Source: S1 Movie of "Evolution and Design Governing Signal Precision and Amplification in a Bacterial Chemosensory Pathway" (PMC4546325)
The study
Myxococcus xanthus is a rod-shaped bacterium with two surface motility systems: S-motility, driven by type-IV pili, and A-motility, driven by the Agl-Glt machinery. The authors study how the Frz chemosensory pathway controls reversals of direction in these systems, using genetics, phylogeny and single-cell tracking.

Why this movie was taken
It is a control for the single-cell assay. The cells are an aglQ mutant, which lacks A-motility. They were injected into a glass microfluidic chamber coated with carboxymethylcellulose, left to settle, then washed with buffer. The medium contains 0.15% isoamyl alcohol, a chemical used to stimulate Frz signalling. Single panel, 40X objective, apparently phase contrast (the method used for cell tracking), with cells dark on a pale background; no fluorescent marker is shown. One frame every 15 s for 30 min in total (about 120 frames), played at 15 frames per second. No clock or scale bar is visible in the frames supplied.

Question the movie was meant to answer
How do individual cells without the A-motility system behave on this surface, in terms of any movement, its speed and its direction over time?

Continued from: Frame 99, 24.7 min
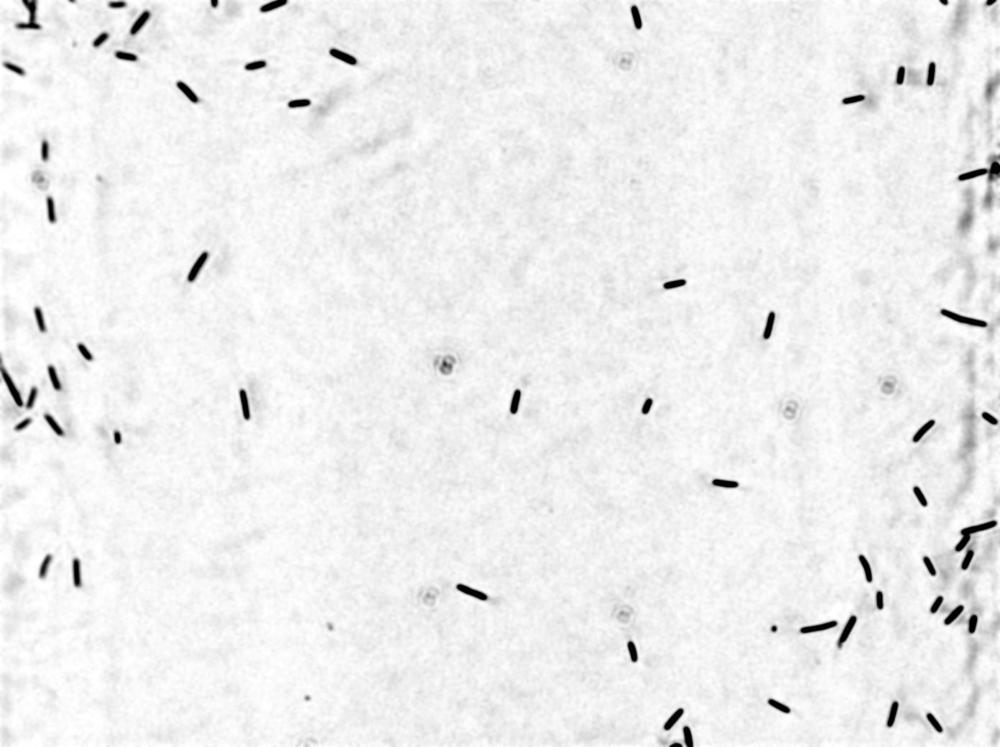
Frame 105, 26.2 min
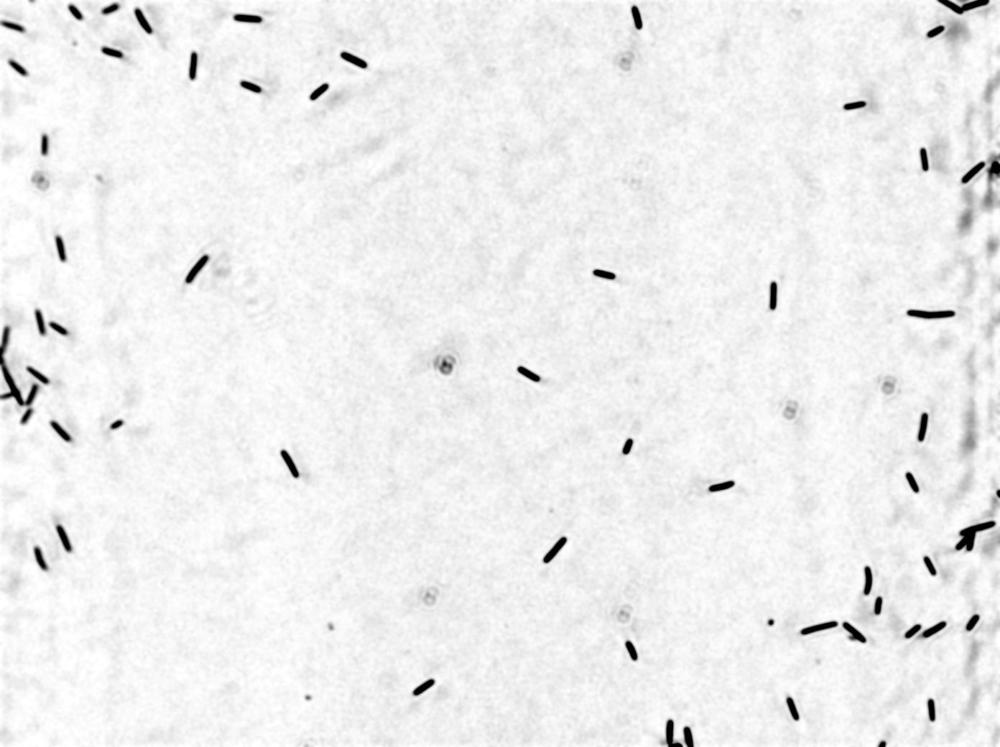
Frz-type reversals and pilus-type runs continue, with speeds that suggest traction can fade gradually as well as cut out. The left-hand rod covers about 2.5 lengths toward the bottom along a bending path, slowing overall until it halts by 26.0 min, perhaps because fewer pili are gripping. The long cell above it creeps under half a length that way, waits about 30 s, then backs up slightly, too small a move to call a firm reversal. The very long cell near the right wall now lies crosswise and slides most of a length away from the wall by 25.4 min, then stops.

At upper right the two neighbours keep separating: one runs nearly four lengths toward the bottom at a fairly steady pace, while the very short one goes toward the top and stalls near the edge. This strengthens the case for each cell making its own pull.

The longer cell of the parted pair turns through about 1.5 lengths by 25.2 min, then slowly retreats roughly a length without turning round. The original chamber-centre cell, which had slowed, resumes a curved run of about three lengths, so that slowdown was temporary.

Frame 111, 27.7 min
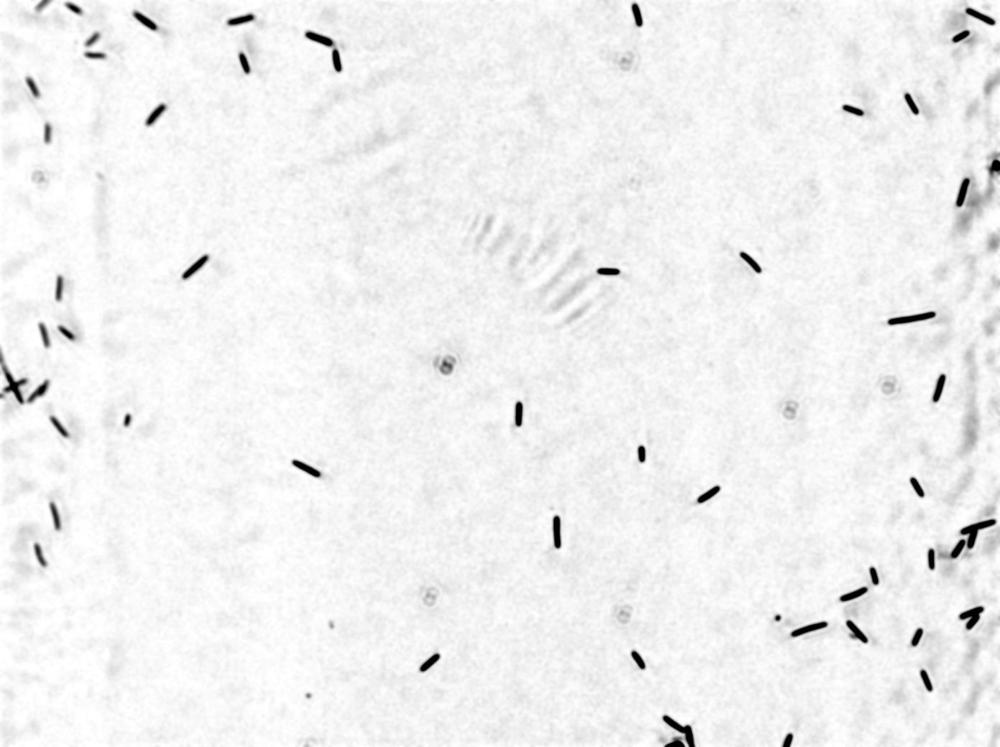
Reversal still outweighs net travel in several isolated cells. The longer cell of the parted pair finishes its retreat at 26.7 min, then moves off the other way without turning round, covering about two lengths toward the bottom. Its previous reversal was near 25.2 min, so its pulling pole has probably switched again after about 1.5 min. A cell newly arrived at lower centre advances most of a length by 26.7 min and backs up about 1.5. One cell at upper right goes a length, waits about 15 s and returns.

Flow does not impose these directions. An out-of-focus body appears to be swept toward the bottom at about 27 min and then drifts slowly back toward the top, while the parted cell keeps going toward the bottom throughout.

A stall need not mean a pole switch. The left-hand rod rests until about 27.2 min, then creeps on with the same end leading, so its pili probably lost and regained grip. The very long cell near the right wall, possibly close to division, slips under half a length after 27.5 min.

At upper left, a short cell reaches a longer one's rear end by 27.2 min, perhaps drawn by pili, though chance contact is possible.

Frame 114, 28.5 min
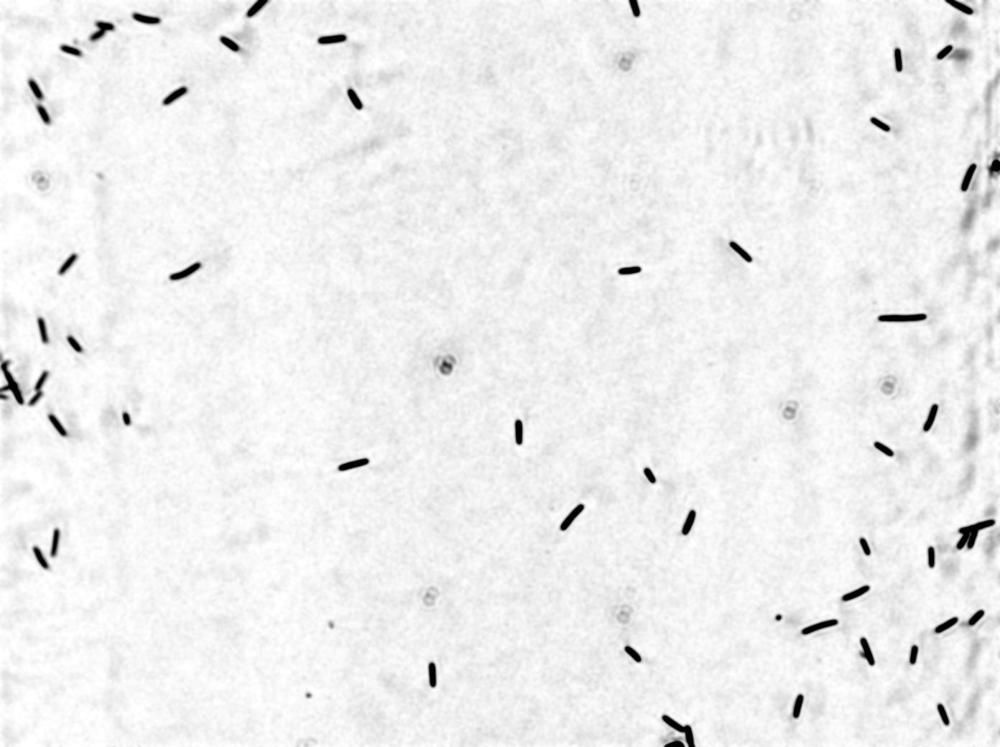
Pilus-type runs and reversals continue close to the end, without AglQ. The newly arrived lower-centre cell creeps toward the top until 28.0 min, then reverses without turning round and covers about a length toward the bottom by 28.5 min, so its leading pole has probably switched again, just over a minute after its last reversal. The original chamber-centre cell also stops advancing at 28.0 min and backs away obliquely by most of a length, its body flexing, as if pili at the other pole pull off-axis. The parted cell beside it ends its own run toward the bottom at 28.2 min and begins to back up.

The left-hand rod confirms that its stall was only lost traction: the same end leads it through about 1.5 lengths at an even pace on a curved path. Below the very long cell, which barely creeps, one cell slides a length toward the bottom while another runs over two lengths the other way, so each probably generates its own pull.

At upper left, the short cell leaves the longer one with its touching end trailing, so that contact was brief.

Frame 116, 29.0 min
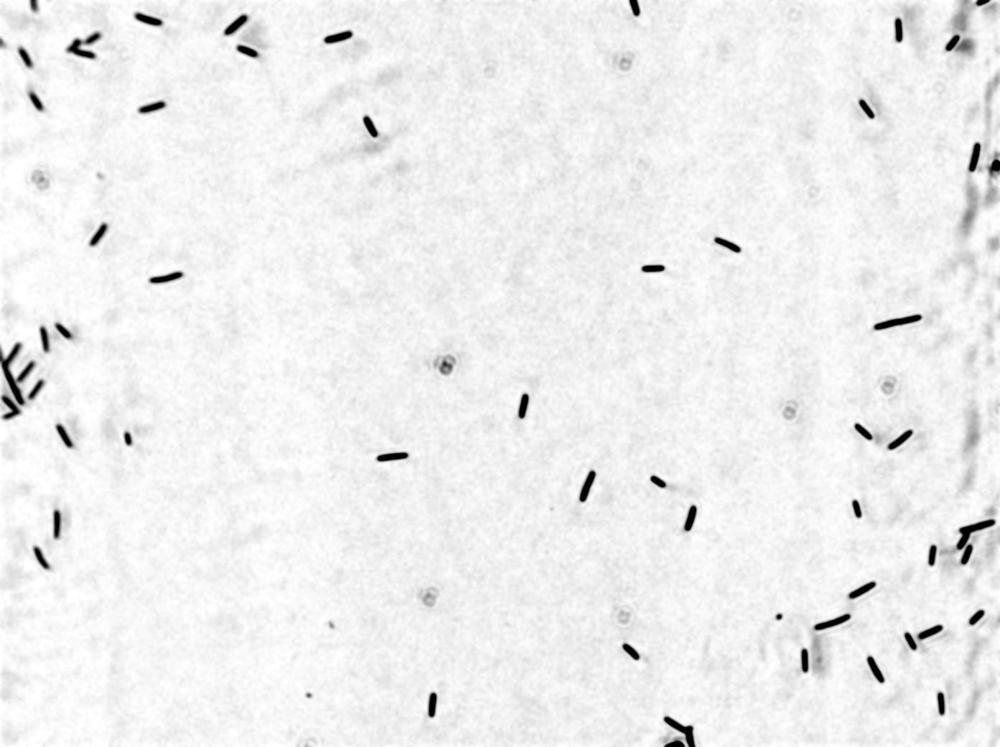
Reversals continue alongside runs in this half minute. At upper left, at least three cells that had been advancing turn back at 28.5 min without turning round and retreat by most of a length, so their pulling poles have probably switched. The lower-centre cell instead keeps going toward the bottom by over a length, so its switch at 28.0 min has become a sustained run. The left-hand rod still advances with the same end leading, over a length at an even pace, as if its pilus grip is now steady.

The clearest sign of separate engines is a pair below the very long cell. One bends, then slides about a length toward the bottom, while its neighbour moves over a length toward the top. They end almost meeting, perhaps drawn by pili, though independent paths could cross. Two short cells nearer the bottom right speed up over two lengths toward the top.

The very long cell only swings and has not divided. One cell loosens from the lower-right clump, while the left-hand cluster rearranges, so attachments remain reversible.

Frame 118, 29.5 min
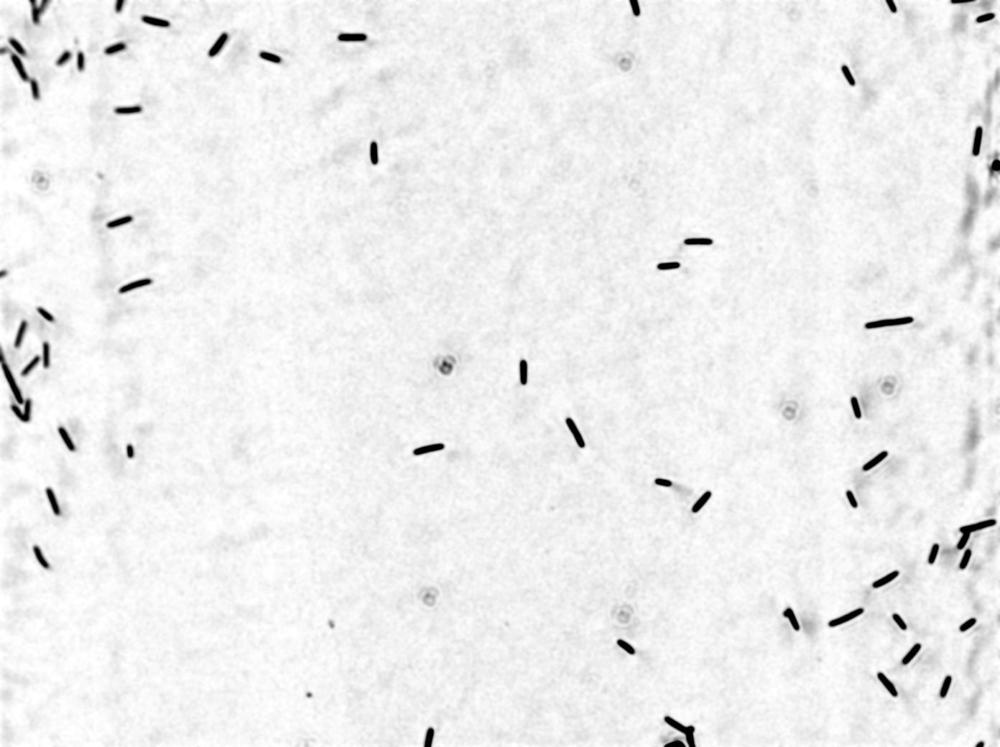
Without AglQ, single cells are still making separate, probably pilus-driven runs as the movie closes. The upper-left cells that turned back at 28.5 min keep retreating by about another length, so those reversals are sustained. A cell right of the chamber centre, which had stopped, moves off with its former rear end leading while its body swings. The lower-centre cell keeps an even pace for over a length toward the bottom. In two pairs, one above the left-hand cluster and one above the centre, neighbours slide in opposite directions, so each probably generates its own pull.

The pair below the very long cell separates again, one member moving toward the top and the other sliding about a length toward lower left. This weakens the idea that pili were drawing them together. A touching group at upper left also breaks up.

Toward the bottom right, a short cell runs nearly two lengths toward the top and reaches a small particle, which itself shifts nearly half a cell length toward it. Pili may have hooked and reeled it in, though collision or flow could also displace it.

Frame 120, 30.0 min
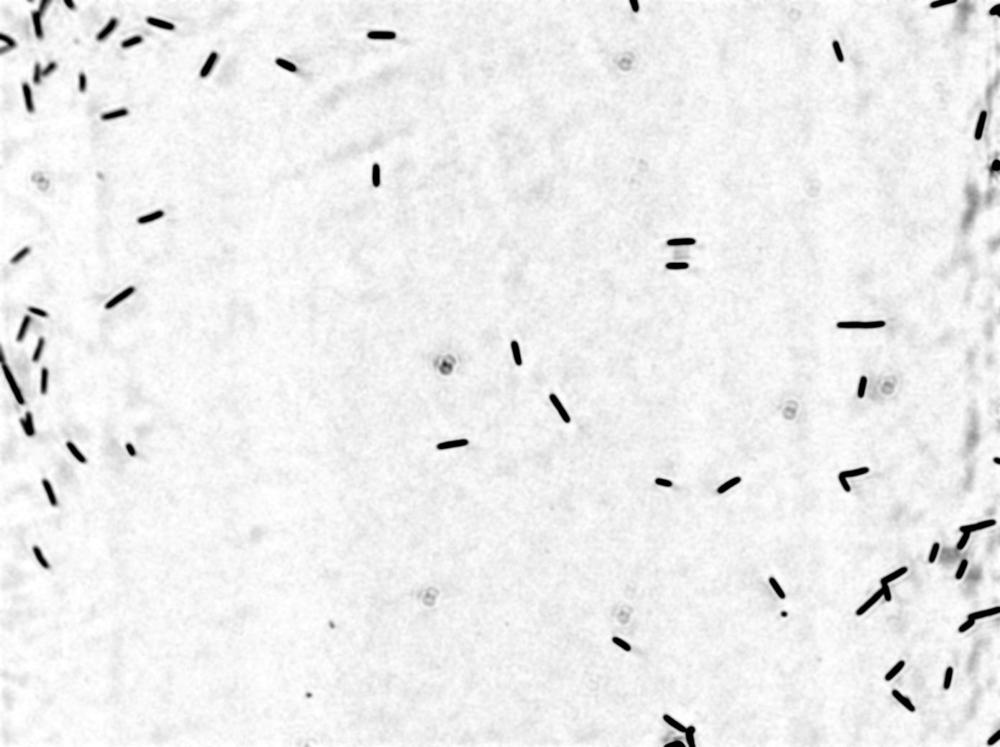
Separate runs, probably pilus-driven, continue to the end without AglQ. The pair above the centre still slides in opposite directions, ending flank to flank, as does the pair above the left-hand cluster. The very long, undivided cell again slides over half its length, as it did around 23 and 25 min, so its recent creeping was a pause and not a fixed inability to move.

Contacts form as well as break. On the lower right, a long cell advances about a length and a short one slightly more, both meeting the end of a slower third cell by 30.0 min. Pili may have gripped that neighbour, but their paths could simply have converged.

The short cell that met the particle passes it and leaves it behind, so any hold was brief.

No new reversal is clear in this half minute. Overall, single *aglQ* cells make stop-and-go runs and repeated reversals on this surface. Proving that pili drive them would need a pilus-less control, and isoamyl alcohol's effect an untreated one.

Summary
These *Myxococcus xanthus* cells lack AglQ, so their active movement probably comes from type-IV pili, which grip the surface at the leading pole and retract. Exchange of MglA and MglB between poles, prompted by Frz, would switch the pulling end. The cells start sparse and roughly aligned (0.0 min). By 3.8 min single cells are running, pausing and backing up without turning, and the shared alignment loosens. The fluid is not still: out-of-focus bodies move toward the bottom around 5 min, toward the top in several spells from 6 to 19 min, and both ways around 27 min. Cells do not follow it. They have no clear shared drift, move overwhelmingly along their own long axes, and neighbours slide in opposite directions (around 21 and 30.0 min), which points to traction by each cell. Runs last from under 30 s to over two minutes and end in halts, slowing or reversal. Responses vary: one long rod stays nearly still until about 24 min, and the very long cell, almost still early on, slides most of a length around 23 and 25 min and moves again at 30.0. Cell contacts form and break throughout. A long cell right of centre comes apart near 15.9 min into two unequal cells, possibly by division.

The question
The movie answers this largely in the affirmative for movement and reversal. Isolated *aglQ* cells move in stop-and-go runs, typically one to two lengths and occasionally over three, and reverse along their long axis. Between frames the typical cell moves about half a length per minute; the fastest tenth of steps exceed about two lengths per minute. For cells 5–7 µm long that is roughly 3 and 11–15 µm/min, and the run near 19.7 min belongs to the fast class. Of 56 cells followed for at least 10 min, 50 back up by at least half a length at least once, on average about every 2.5 min; crowding makes this approximate. Repeated reversals keep net travel small: one cell near the centre reversed near 25.2 and 26.7 min. In the companion wild-type movie on the same surface, also with isoamyl alcohol, step speeds in cell lengths are similar or slightly higher, so the loss of A-motility makes little difference to movement here, as expected if pili do most of the work. Sampling every 15 s may miss brief reversals. Without pilus-less, *frz* or untreated cells, neither pilus dependence nor an isoamyl alcohol effect is shown.

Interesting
1. *Two cells that part behave differently, but not for good.* After separating near 15.9 min, the longer cell runs about six lengths by 18.7 min while the shorter mostly swings; the shorter one starts travelling only after about 23 min. Pili or polarity proteins may be inherited unequally and then made good. Confidence is low: this is one pair, its lengths are unequal (about 40:60), and division is inferred. Tracking many divisions with labelled PilT or MglA would test it.

2. *Stalling and pole switching look separable.* The left-hand rod halts at 26.0 min, then resumes with the same end leading, whereas the chamber-centre cell waits over a minute from 4.5 min and then reverses. Lost grip and polarity change may be separate events. The pattern is moderately sure, its cause less so. Imaging labelled pili with MglA or MglB in wild-type and *frz* cells would help.

3. *A very short profile on the left keeps about half the usual cell length throughout.* It swings in place at first, but wanders back and forth over about three normal cell lengths, for example moving two lengths between 22.7 and 23.7 min. Tilted cells tethered by pili generally stop moving across the surface in other work (PMC4731782) and should vary in apparent length, so a genuinely small cell is at least as likely. Focal stacks, a membrane or DNA stain and a *pilA* mutant would distinguish these.

